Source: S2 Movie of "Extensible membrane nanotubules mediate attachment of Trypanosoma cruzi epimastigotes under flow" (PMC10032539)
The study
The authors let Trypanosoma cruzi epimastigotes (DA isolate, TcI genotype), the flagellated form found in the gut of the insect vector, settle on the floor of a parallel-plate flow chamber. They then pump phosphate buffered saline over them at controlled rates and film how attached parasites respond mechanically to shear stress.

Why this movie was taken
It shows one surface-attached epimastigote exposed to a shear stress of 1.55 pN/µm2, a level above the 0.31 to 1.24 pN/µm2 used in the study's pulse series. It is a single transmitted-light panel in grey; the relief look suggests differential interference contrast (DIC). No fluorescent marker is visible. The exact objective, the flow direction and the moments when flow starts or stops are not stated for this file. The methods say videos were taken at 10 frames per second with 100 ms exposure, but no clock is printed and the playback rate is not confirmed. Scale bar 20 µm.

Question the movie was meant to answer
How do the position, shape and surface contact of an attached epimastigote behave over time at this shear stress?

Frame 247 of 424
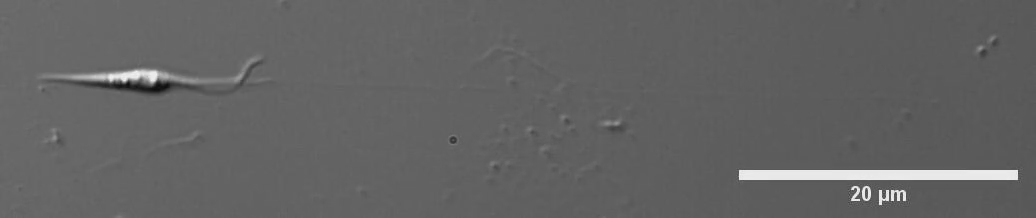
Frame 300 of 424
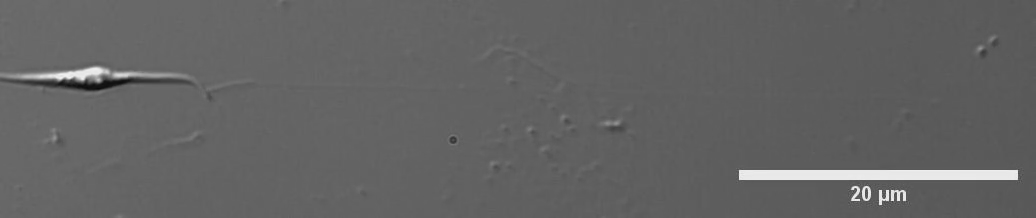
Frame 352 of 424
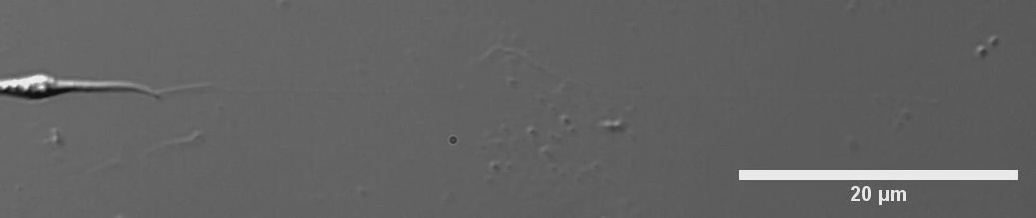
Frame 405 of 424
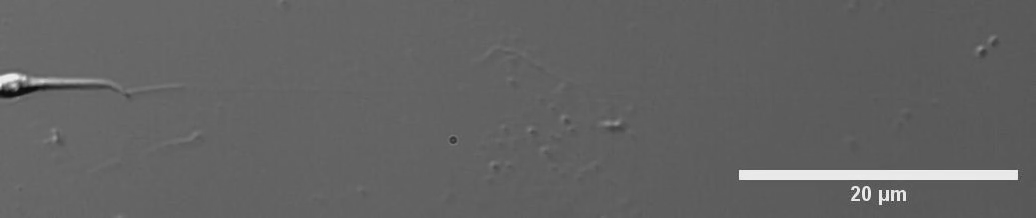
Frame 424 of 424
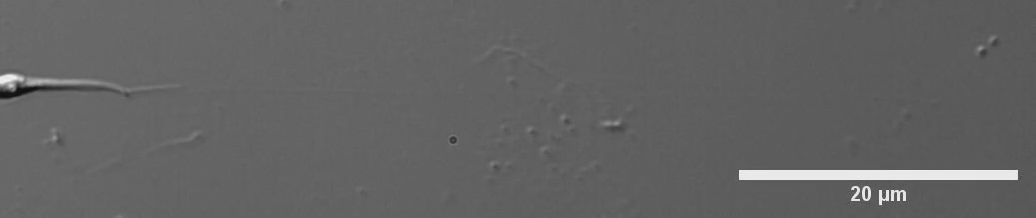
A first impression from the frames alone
The strand's junction appears to migrate along the flagellum toward its tip under load. Frames: at 254-278 the strand leaves near the flagellar bend, roughly 2 µm of arc behind the free tip, although contact is not resolved there. By 291 the junction is clear, about 1 µm behind the tip. It lies about 0.5-0.6 µm behind at 300-339 and only a short stub remains beyond it at 363-424. The notes place the junction 'behind the tip' but do not describe this drift. Known: membrane tethers can slide over fluid membrane, and flagellar surfaces can move cargo. Inference: the tether root may be mobile in the flagellar membrane, dragged distally until it jams at the tip, which would also explain why the hook opens. Sizes are eye estimates near the resolution limit.

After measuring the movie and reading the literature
Tether's cell end shifts along flagellum toward tip
In one attached parasite dragged by flow, the point where a thin membrane tether leaves the cell shifts from near the base of the flagellum to near its tip, which looks like the tether's cell end sliding along the flagellum; the paper names such migration but shows it in another cell and in the opposite direction.

A Trypanosoma cruzi epimastigote held under flow trails thin tethers. The first reader thought one tether's junction drifts along the flagellum to its tip. The apparent drift is real in the pixels, but only its larger, earlier part clearly reflects movement along the flagellum. Everything here is one strand on one cell.

The negative result first. From 288 to 424 the tip-side stub shortens from 1.2 to 0.46 µm, but the base side gains only 0.1-0.2 µm, with no significant trend. Tilting of the hook can explain much of that. The automatic offset, 1.55 to about 0.67 µm, is a projection with the same weakness.

Between 254 and 288 the base side grows from 5.3 to 7.1 µm while the tip side falls from 2.6 to 1.2 µm. Tilt of the distal arm cannot do that. But contact is hidden before 284, and much of the change spans a hook reversal in blurred frames, so it may be one step. In four well-fitted frames, the strand line misses the later root position by 0.6-1.3 µm.

Earlier still, the strand emerges beside the body shoulder at 214 and then 0.9, 2.1, 4.7 and 5.05 µm along at 222, 230, 242 and 246, as the body is dragged past its nearly stationary far end. The root may be hidden behind those points.

The likeliest reading is a mobile root pulled passively toward the tip. Most movement came while the cell moved away from the far end. Later, over 313-375, the cell slipped 4.8 µm and the far end 3.8 µm while the root hardly moved. This fits arrest near the tip, as the first reader proposed, and corrects my earlier statement that the root stops with the cell. A resolution floor would look alike. Active transport and re-rooting remain untested.

The source paper already states that nanotubule ends migrate along the flagellar membrane, shown in another cell from tip toward pocket (Fig 7). For this movie it reports a second filament; Fig 6 and S4 Fig show it at the tip. Fig 4 is another doubly tethered cell. The response letter does not discuss it. S3 hints at a tip-ward return when the V straightens, with the tether unresolved; S1 shows none. Related neutrophil papers describe no sliding root in the passages read. It is a modest new case of something the authors named.

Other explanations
1. Hook tilt with a fixed root. For 288-424: about 40%, because base-to-root gains only 0.1-0.2 µm, within error. For the whole 214-288 change: about 5%, because tilt of the distal arm cannot lengthen the base side by 1.9 µm (254-288).
2. Strand hidden under the flagellum, rooted more proximally until 284, then a single relocation: about 20%. For: contact is unresolved, and the 278-288 change spans blurred frames. Against: the strand leaves the distal arm from 285 on, so some relocation still occurred.
3. Peeling or detach-and-re-root of an adhesion rather than a sliding root: about 12%, overlapping rival 2. For: at 190-191 a strand released, and at about 205-209 a strand end appears beside the shoulder, so re-attachment occurs in this cell.
4. Active flagellar surface transport: about 8%. Known for flagella in general; no test here. Root and body displacement matching at 246-288 favours passive, but is not decisive.
5. Drift, splice or display artefact: under 1%.

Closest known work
Nearest: PMC10032539 (opened, the source). Same: nanotubule root migrates along the flagellar membrane. Different: another cell, tip toward pocket, inferred from body shape. Left as new: the opposite direction, with the emergence point visible at intermediate positions in 1 cell.
PMC4928115 (opened, passages): neutrophil tethers that break can become slings. Similar to the release at 190-191 and re-attachment by about 209. Slings are described as consistent with cytoskeletal anchoring; the passages read describe no sliding root.
PMC8230032 (opened, passages): review citing Cuvelier et al. 2005 that nearby vesicle tethers merge, which implies movable roots (my inference); coalescence in rolling neutrophils is said to be unknown. Cuvelier was not opened.
PMC6334941 (listing only): particles moving inside tethers; a different question.
Searches for tether sliding on flagellum, cilium or axon gave no direct match; the search covers titles and abstracts of open papers only.

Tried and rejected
Rejected: my earlier statement that root movement follows body slip and stops with the cell (a check contradicts it). Rejected: my earlier claim that total-length constancy rules out tilt throughout; it does so for 254-288 but not for 288-424. Rejected: the far end as a fixed pad; it is almost still at 214-246 but slips about 5.3 µm over 285-424.
Discarded: scripts failing on import; crops on the wrong rows (a check's duplicate and scale checks were kept); strand-end values in a check after frame 285; strand fits at 258 and 266.
Speeds assumed 10 fps, which is unconfirmed, so rates are not used.

